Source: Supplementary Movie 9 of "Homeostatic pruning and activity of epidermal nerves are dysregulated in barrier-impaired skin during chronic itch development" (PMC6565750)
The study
The authors image sensory nerve endings in the epidermis of living, anaesthetised mice and ask how they are arranged relative to keratinocyte tight junctions, in normal skin and in skin with an impaired barrier. Spade mice carry a homozygous Jak1 point mutation that impairs the epidermal barrier; they are used as a model of atopic dermatitis and spontaneously develop itchy dermatitis of the ear.

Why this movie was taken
It is part of the time-lapse description of nerve fibres and tight junctions in Spade ear epidermis; control mice were filmed separately. Green is ZO-1-Venus, a tight junction protein fused to Venus, which outlines keratinocyte borders where junctions are present. Red is Nav1.8-tdTomato, which labels sensory nerve fibres. Single panel: an intravital confocal stack shown as a tilted 3D box, depth 16.4 µm. The printed clock (h:mm:ss) runs from 0:00:00 to 3:10:00; stacks in this type of recording were taken every 6 to 10 min. Scale bar 10 µm.

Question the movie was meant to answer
How do the nerve fibres and the tight junction signal in this skin change over about three hours, where, and on what time scale?

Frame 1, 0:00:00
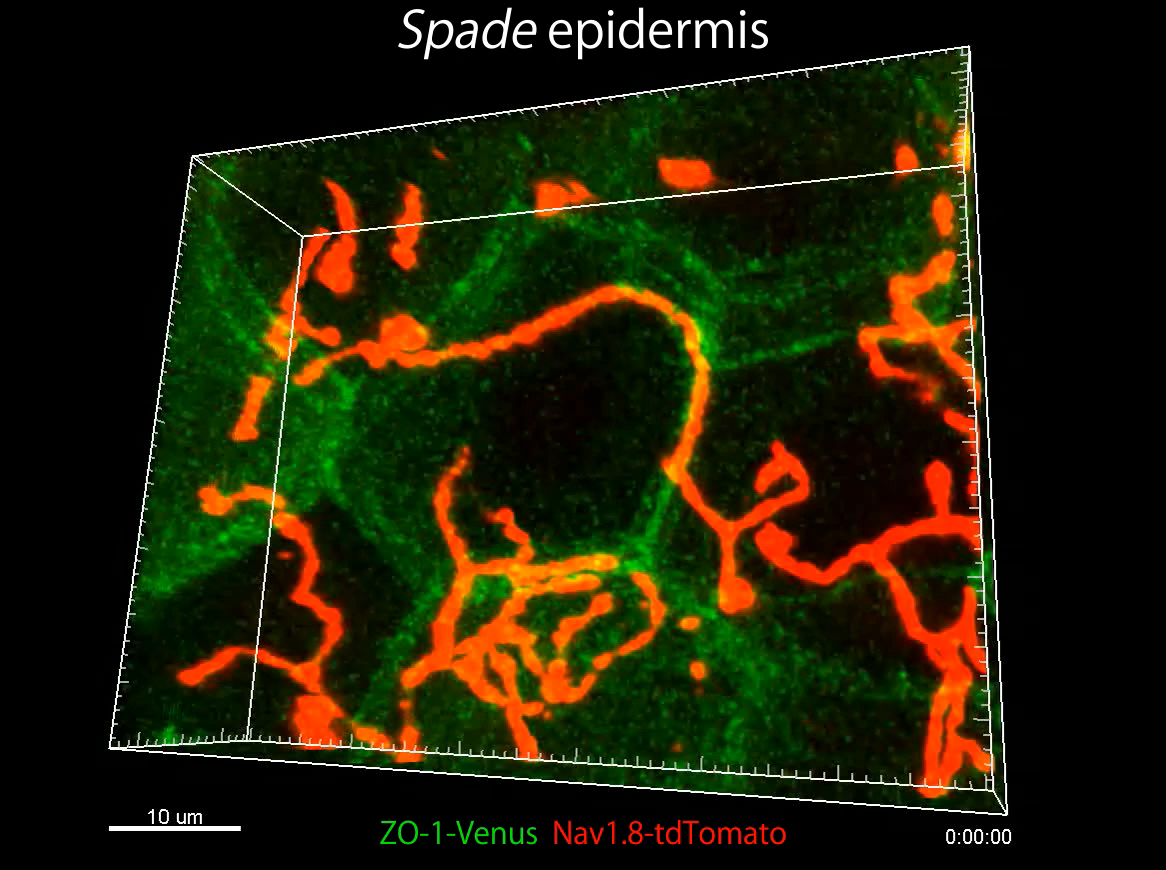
The outer living epidermis is being filmed, where flattened granular keratinocytes seal to one another through tight junctions. ZO-1 scaffolds these junctions on the actin cortex, so ZO-1-Venus traces cell borders. The Nav1.8-tdTomato fibres are peripheral branches of sensory neurons, many of them nociceptors, whose cell bodies lie far away in the ganglia. In healthy epidermis the barrier must stay closed while keratinocytes are continually replaced from below, and endings normally lie beneath it. The recording asks whether endings and junctions keep that arrangement in Jak1-mutant skin.

At the start, the central keratinocyte, about 25 µm wide, carries two nested ZO-1 outlines: a broad outer one arching above the fibre and doubling the lower edge, and an inner one at the right and lower borders. In normal mouse ear, such double-edged polygons mark cell turnover, when a smaller junction polygon forms beneath the old one, which then disappears (PMC5127639); this cell is probably at that stage. Innervation is dense and uneven. One long fibre bends inside the outer outline and forks into a looped branch and a bulb-tipped branch. Its far end tapers free at the neighbouring cell's border, with no visible link to a trunk, so it may already be a severed piece. A tangle of fine branches fills the cell below. This tilted projection cannot show whether any fibre crosses a junction.

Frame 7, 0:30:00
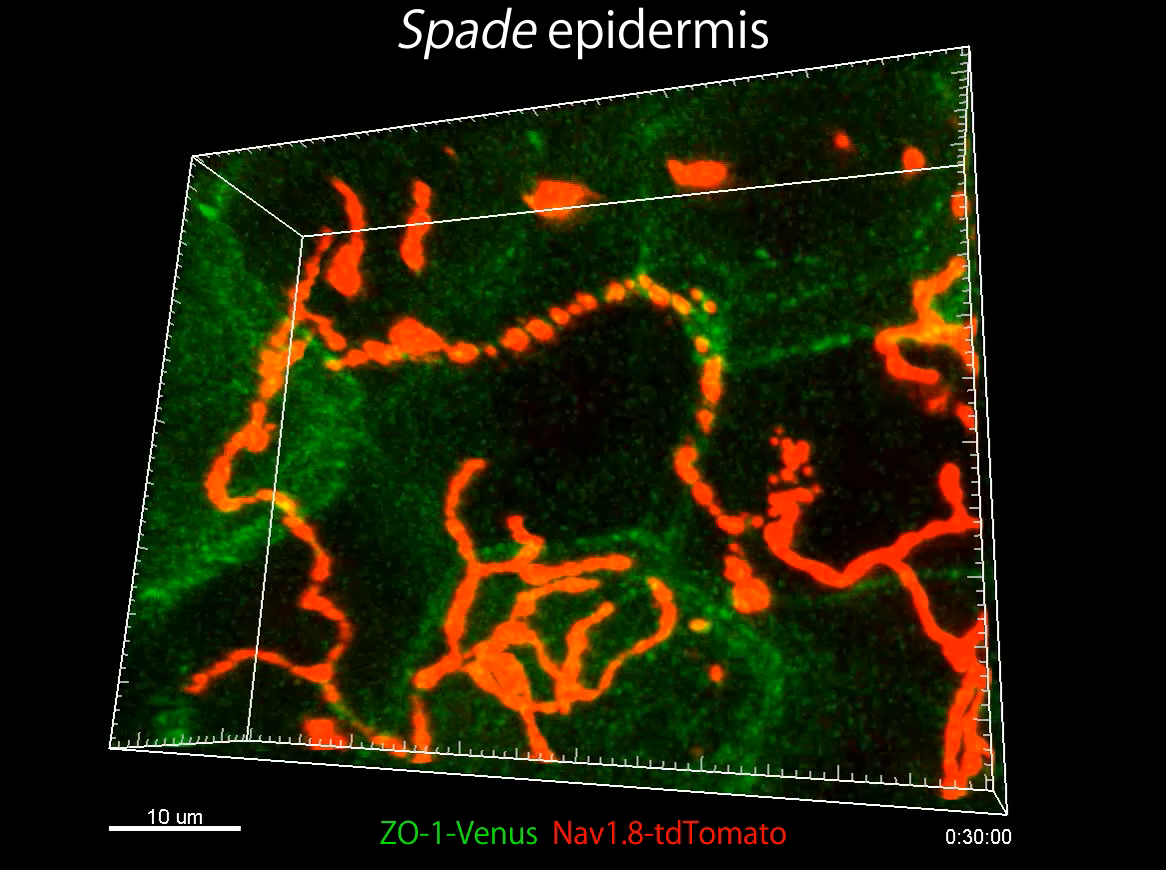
One nerve fibre abruptly breaks up while its neighbours survive, and in the same ten minutes the central cell loses much of its outer tight-junction outline. The Nav1.8-tdTomato fibre is continuous at 0:20:00, but by 0:30:00 it is a string of beads with gaps, its looped branch is a cluster of granules and the stalk of its bulb-tipped branch is broken. Near-simultaneous failure along about 45 µm and both branches suggests self-destruction of a piece already cut off, rather than tip-by-tip withdrawal. In cultured mouse sensory axons, calcium rises just before fragmentation after severing (PMC8973397); calcium is not reported here. Beading alone can be reversible. The adjacent ending, whose tip had advanced to the loop, and the tangle stay continuous, arguing against general light damage or ischaemia.

The outer ZO-1 arch above the fibre drops to about half its contrast or less by 0:30:00, and the lower edge becomes a single line. The border between the right-hand neighbours and the far-left bands hold steady, so a focus shift is a poor explanation; probably the old polygon is dissolving and leaving the inner one. The right border also dims to less than half but persists. Ten-minute sampling cannot show whether junction change or breakage came first, or whether one caused the other.

Two fibre pieces near the far-left cell now look joined; a deeper projection of the same field shows them joined from the start, so they moved into view rather than fused.

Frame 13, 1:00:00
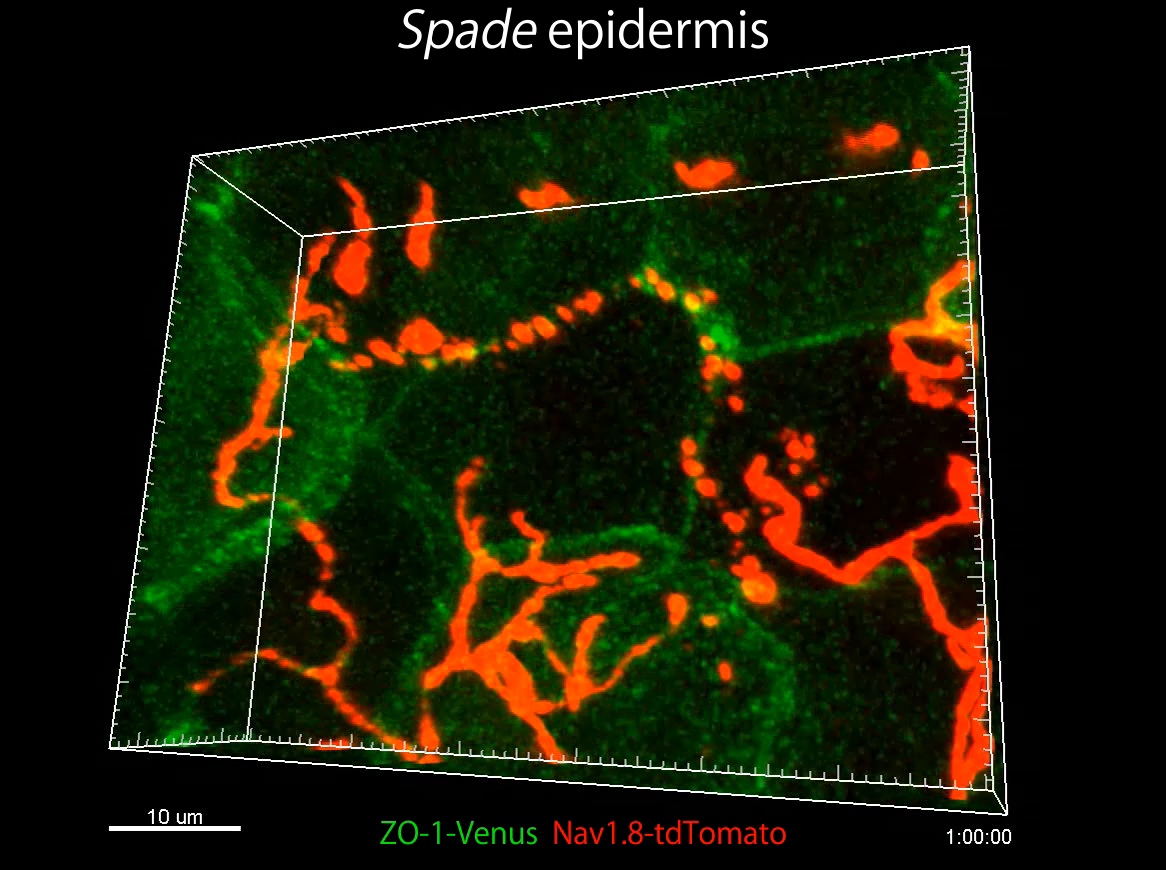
The fragmented fibre is not recovering. Over these 30 minutes its beads become rounder and more widely separated, and the elongated Nav1.8-tdTomato piece below the upper bend splits by 0:40:00, so reversible beading now looks unlikely. The pieces stay almost in place and bright, so clearance lags well behind breakage. Neighbouring skin cells may later engulf them: keratinocytes do so in larval zebrafish, but Langerhans cells do most of it in the adult (PMC10110399).

The adjacent ending remains active: its blunt tip rounds up, then by 0:50:00 sends out a new process that extends a few micrometres toward the beaded border, past the granule cluster, probably by actin-driven growth. In the tangle, a hooked branch shortens to a bulb on a thinned stalk, more like local retraction than wholesale collapse. Remodelling therefore differs from branch to branch.

The central cell is left with a single, smaller ZO-1 outline. The outer arch above the beads is almost gone by 1:00:00, while the right border remains as one thin line, the lower border stays strong, and a fine line appears under the left part of the bead chain. The beads thus lie along the inner polygon, as expected if the new junction has taken over the seal while the old one disappeared.

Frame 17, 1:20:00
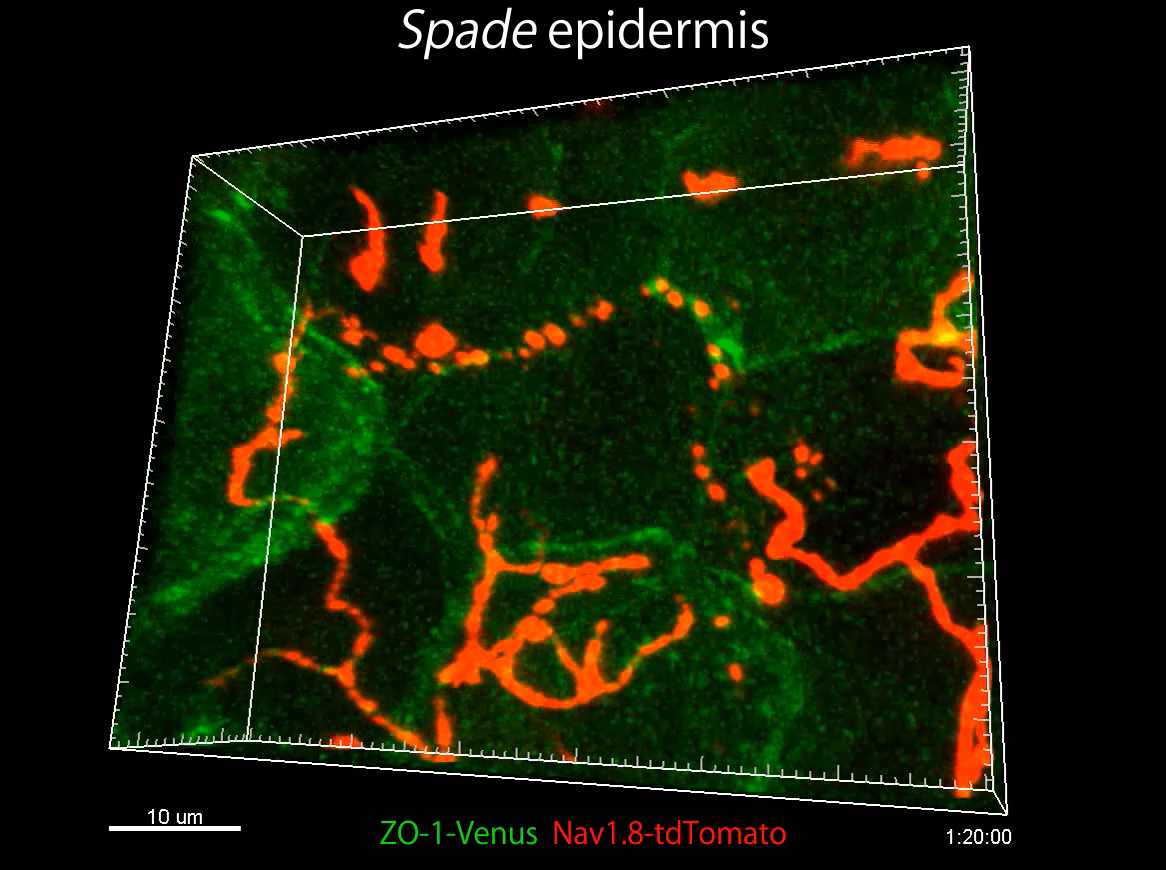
Debris from the collapsed fibre is starting to disappear along one stretch. Several Nav1.8-tdTomato beads on the tangle side of the upper corner fade to faint specks or vanish by 1:20:00, whereas those along the upper border thin more gradually. Such patchy loss fits uptake or digestion by neighbouring cells, although no uptake is visible.

Other losses here are better explained by tissue leaving the imaged slab. The tangle's thick lower trunk drops out by 1:10:00, and a short hooked branch near the left end of the bead chain, continuous at 1:10:00, turns into granules on a faint thread; a deeper projection of the same field keeps both continuous. In the tangle, a small twig fades and others look more beaded, but the outer branch that had shortened now has a thicker stalk, so its thinning was reversible even though its hook stayed retracted. The adjacent ending persists without clear further advance.

ZO-1 sharpens along the far-left cell near the hooked branch, while the right border of the central cell weakens to about half of its 1:00:00 contrast beside the fading beads. Diffuse ZO-1-Venus haze rises inside the central cell at the same time, so part of that weakening is lost contrast rather than lost junction.

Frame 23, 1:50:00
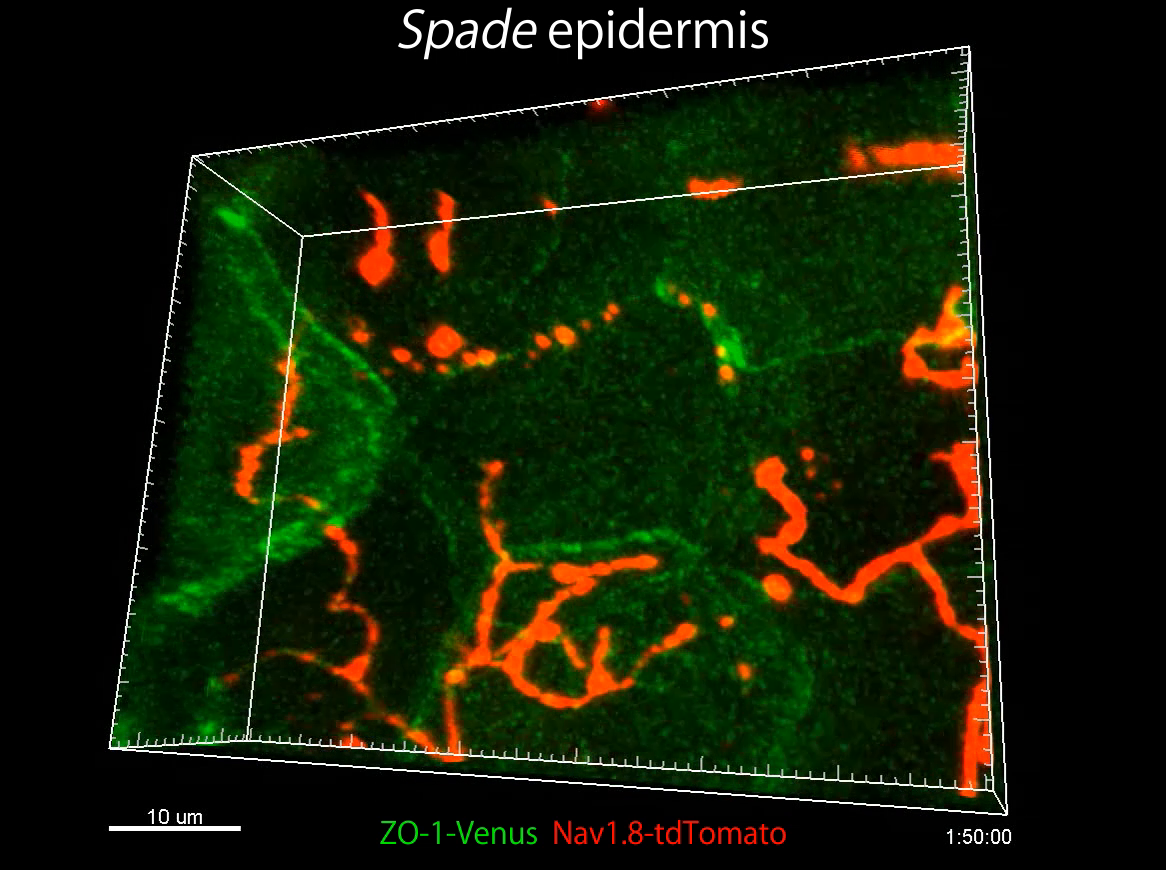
Clearance of the dead fibre is now its main change. The three Nav1.8-tdTomato beads beside the adjacent ending dim by 1:30:00, one faint speck remains at 1:40:00 and none at 1:50:00. The neighbouring ending and the ZO-1 corner stay in view, so a depth shift is a poor explanation. Keratinocytes or Langerhans cells are probably engulfing and digesting the pieces, though no uptake is visible. Along the upper border the beads shrink and thin out more slowly, the granule cluster also fades, and the bulb of the dead side branch has lost more than half its area since 1:00:00.

The adjacent ending still probes: it extends a short hook toward those granules by 1:30:00 and withdraws it by 1:40:00, leaving a blunt tip, so it explores without taking over the vacated path. The upright twig above the tangle likewise lengthens by about 2 µm and then shortens. Several intact fibres elsewhere look thinner too, so the thinning of tangle branches here is not proof of degeneration.

ZO-1 persists at the upper corner and above the tangle, and the far-left cell now shows two nested outlines, probably another polygon in turnover. The right border of the central cell is at its faintest, barely traceable at 1:50:00, but haze within the cell is also high, so loss of the junction cannot be inferred.

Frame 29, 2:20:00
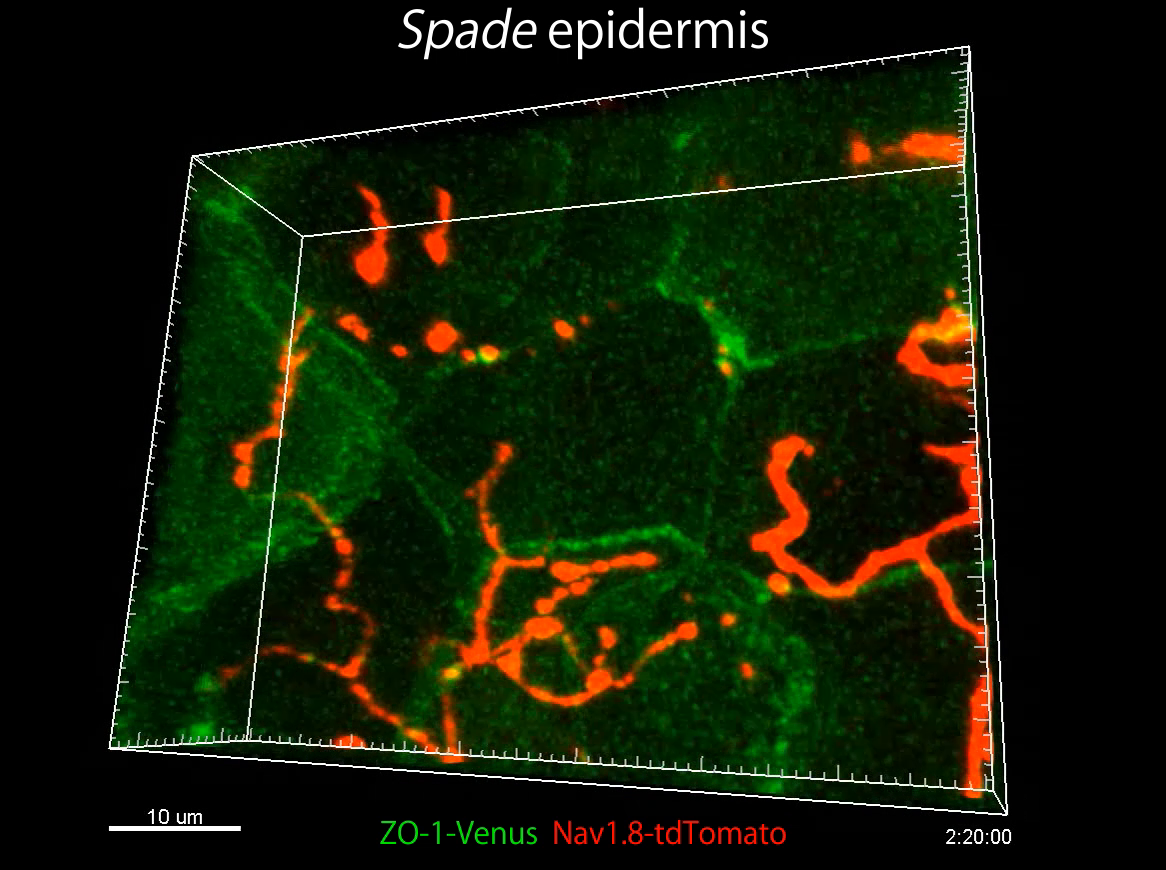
Clearance continues, while the tangle beads without clearly breaking. Debris along the upper border thins further, although the largest bulb, already present before the collapse, persists, and the beads at the ZO-1 corner dwindle to about half their area. In the tangle, an inner twig leaves an isolated bulb at 2:00:00 but is linked again by 2:10:00, so its stalk probably sits near the detection limit. The connecting branch becomes a chain of beads by 2:10:00 with apparent gaps by 2:20:00, yet a deeper projection of the same field shows it unbroken. This is local thinning or swelling, not established degeneration.

The adjacent ending advances by 2 to 3 µm and curves its tip toward the remaining granules, which have almost disappeared.

ZO-1 is more traceable from 2:00:00 as a thin, continuous line along the path of the cleared beads, linking the upper corner to the border above the tangle. The haze inside the cell drops at the same step, so an existing junction probably regains contrast rather than assembling anew. The border beneath the adjacent ending brightens by 2:20:00 to about twice its earlier contrast. A compact ZO-1 spot overlaps the base of the tangle's stem. At the far left, the nested bands peak at 2:10:00 and then dim by about a third, probably as an old polygon starts to disappear.

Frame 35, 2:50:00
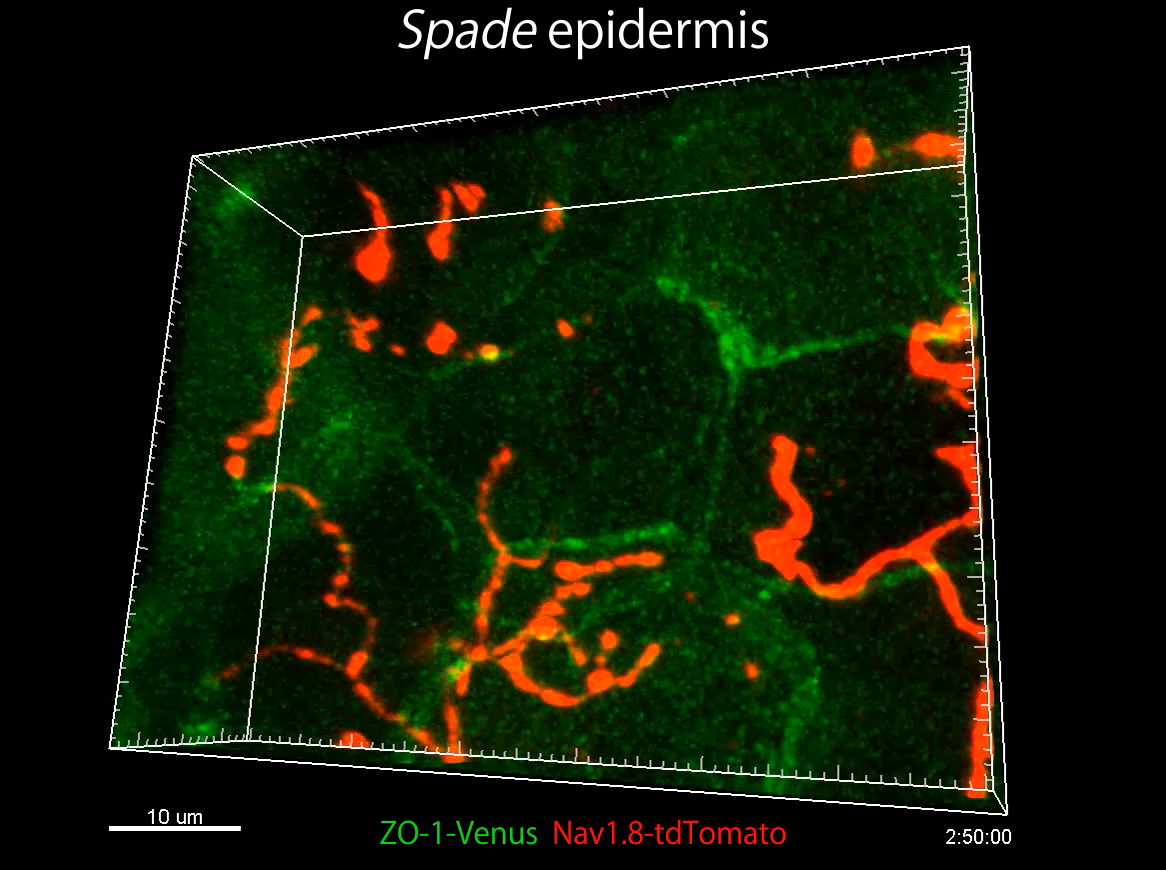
The tangle retracts locally rather than collapsing. The loop's outer arm, nearly unchanged until 2:30:00, shortens by about 3 µm by 2:50:00, and the thin strand inside separates from its lower end. The upright stem narrows into beads and shows a gap near its base, beside the compact ZO-1 spot, but a deeper projection of the same field shows the stem continuous there, so it need not be severed. Tip withdrawal is the clearest process; breakdown of the inner strand is likely.

The adjacent ending loses its curved tip by 2:40:00 and is left blunt beside a small Nav1.8-tdTomato speck, so its advance was temporary, while its base thickens. The bulb of the dead side branch, which outlasted the nearby beads, shrinks and can no longer be told apart from that base by 2:40:00. The last granules at the ZO-1 corner fade, while the largest upper-border bulb persists, so clearance remains uneven.

ZO-1 strengthens along the border running from that corner toward the neighbouring fibres, and the border below looks double, with a second faint line about 1.5 µm inside the central cell. In normal mouse epidermis a replacement junction forms before the old one is lost (PMC5127639); this could be that process, or two depths overlapping. The far-left bands fade almost completely by 2:40:00. New nerve pieces near the upper bulbs probably entered the imaged depth.

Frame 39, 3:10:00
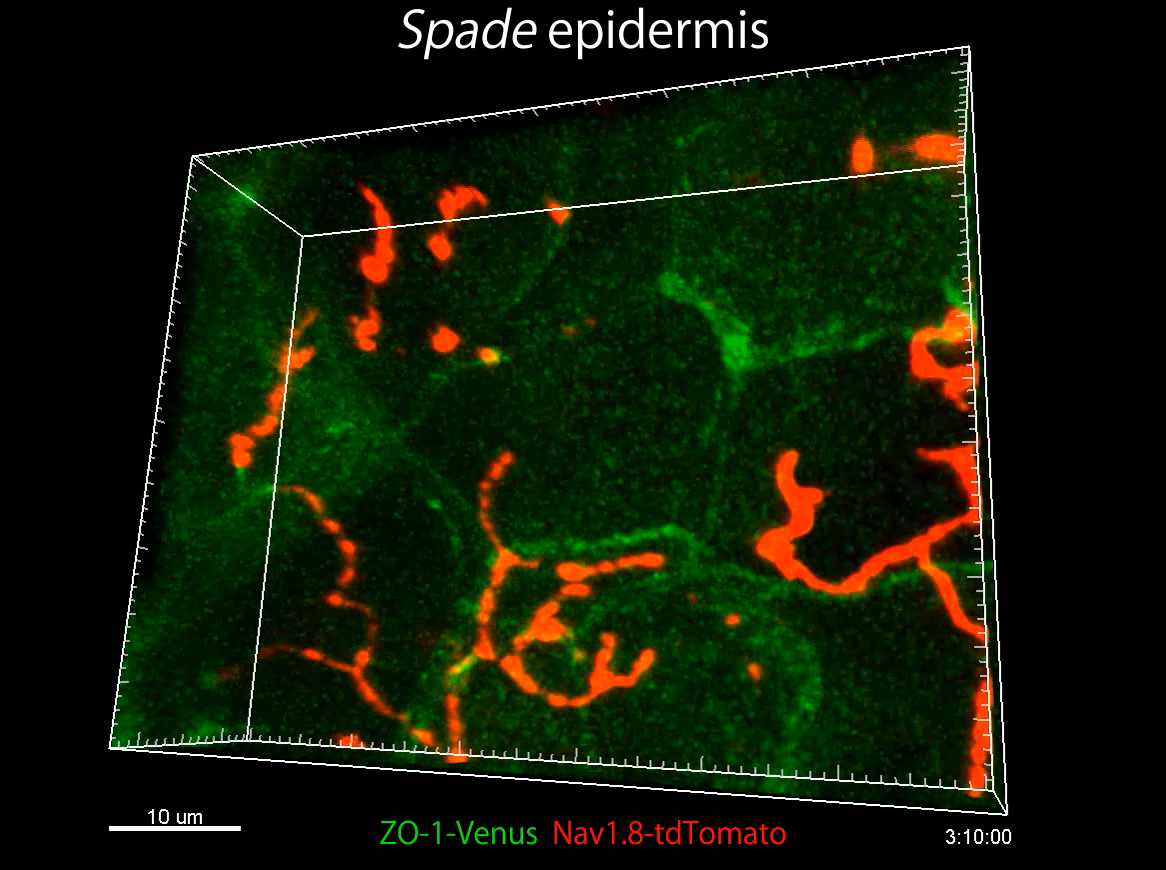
The tangle thins further but is not shown to be cut off, and the adjacent ending stays dynamic. The Nav1.8-tdTomato strand joining the stem to the tangle thins by 3:00:00 and is gone by 3:10:00 in this view, yet a deeper projection of the same field keeps an arched link and the lower trunk continuous, so the strand probably left the imaged slab or became too thin to detect. The thin strand inside the loop shrinks to a faint speck, the one probable breakage here. The inner bulb is linked to the loop and the stem reaches its base again, which shows how readily gaps open and close.

The adjacent ending puts out a short side bud by 3:00:00 and keeps it, consistent with local cytoskeletal growth. Another upper-border bead fades to specks while the largest bulb persists, putting clearance at one to nearly three hours or longer, against ten minutes or so for the first collapse.

ZO-1 stays strong from above the tangle to beneath the adjacent ending. The right border of the central cell is faint and still partly double in its upper half, so replacement there remains unproven. The clearest ZO-1 change close to nerve loss therefore remains the early fading of the outer polygon as the fibre collapsed; later pruning has no matching junction loss, though a tilted projection cannot exclude local contact.

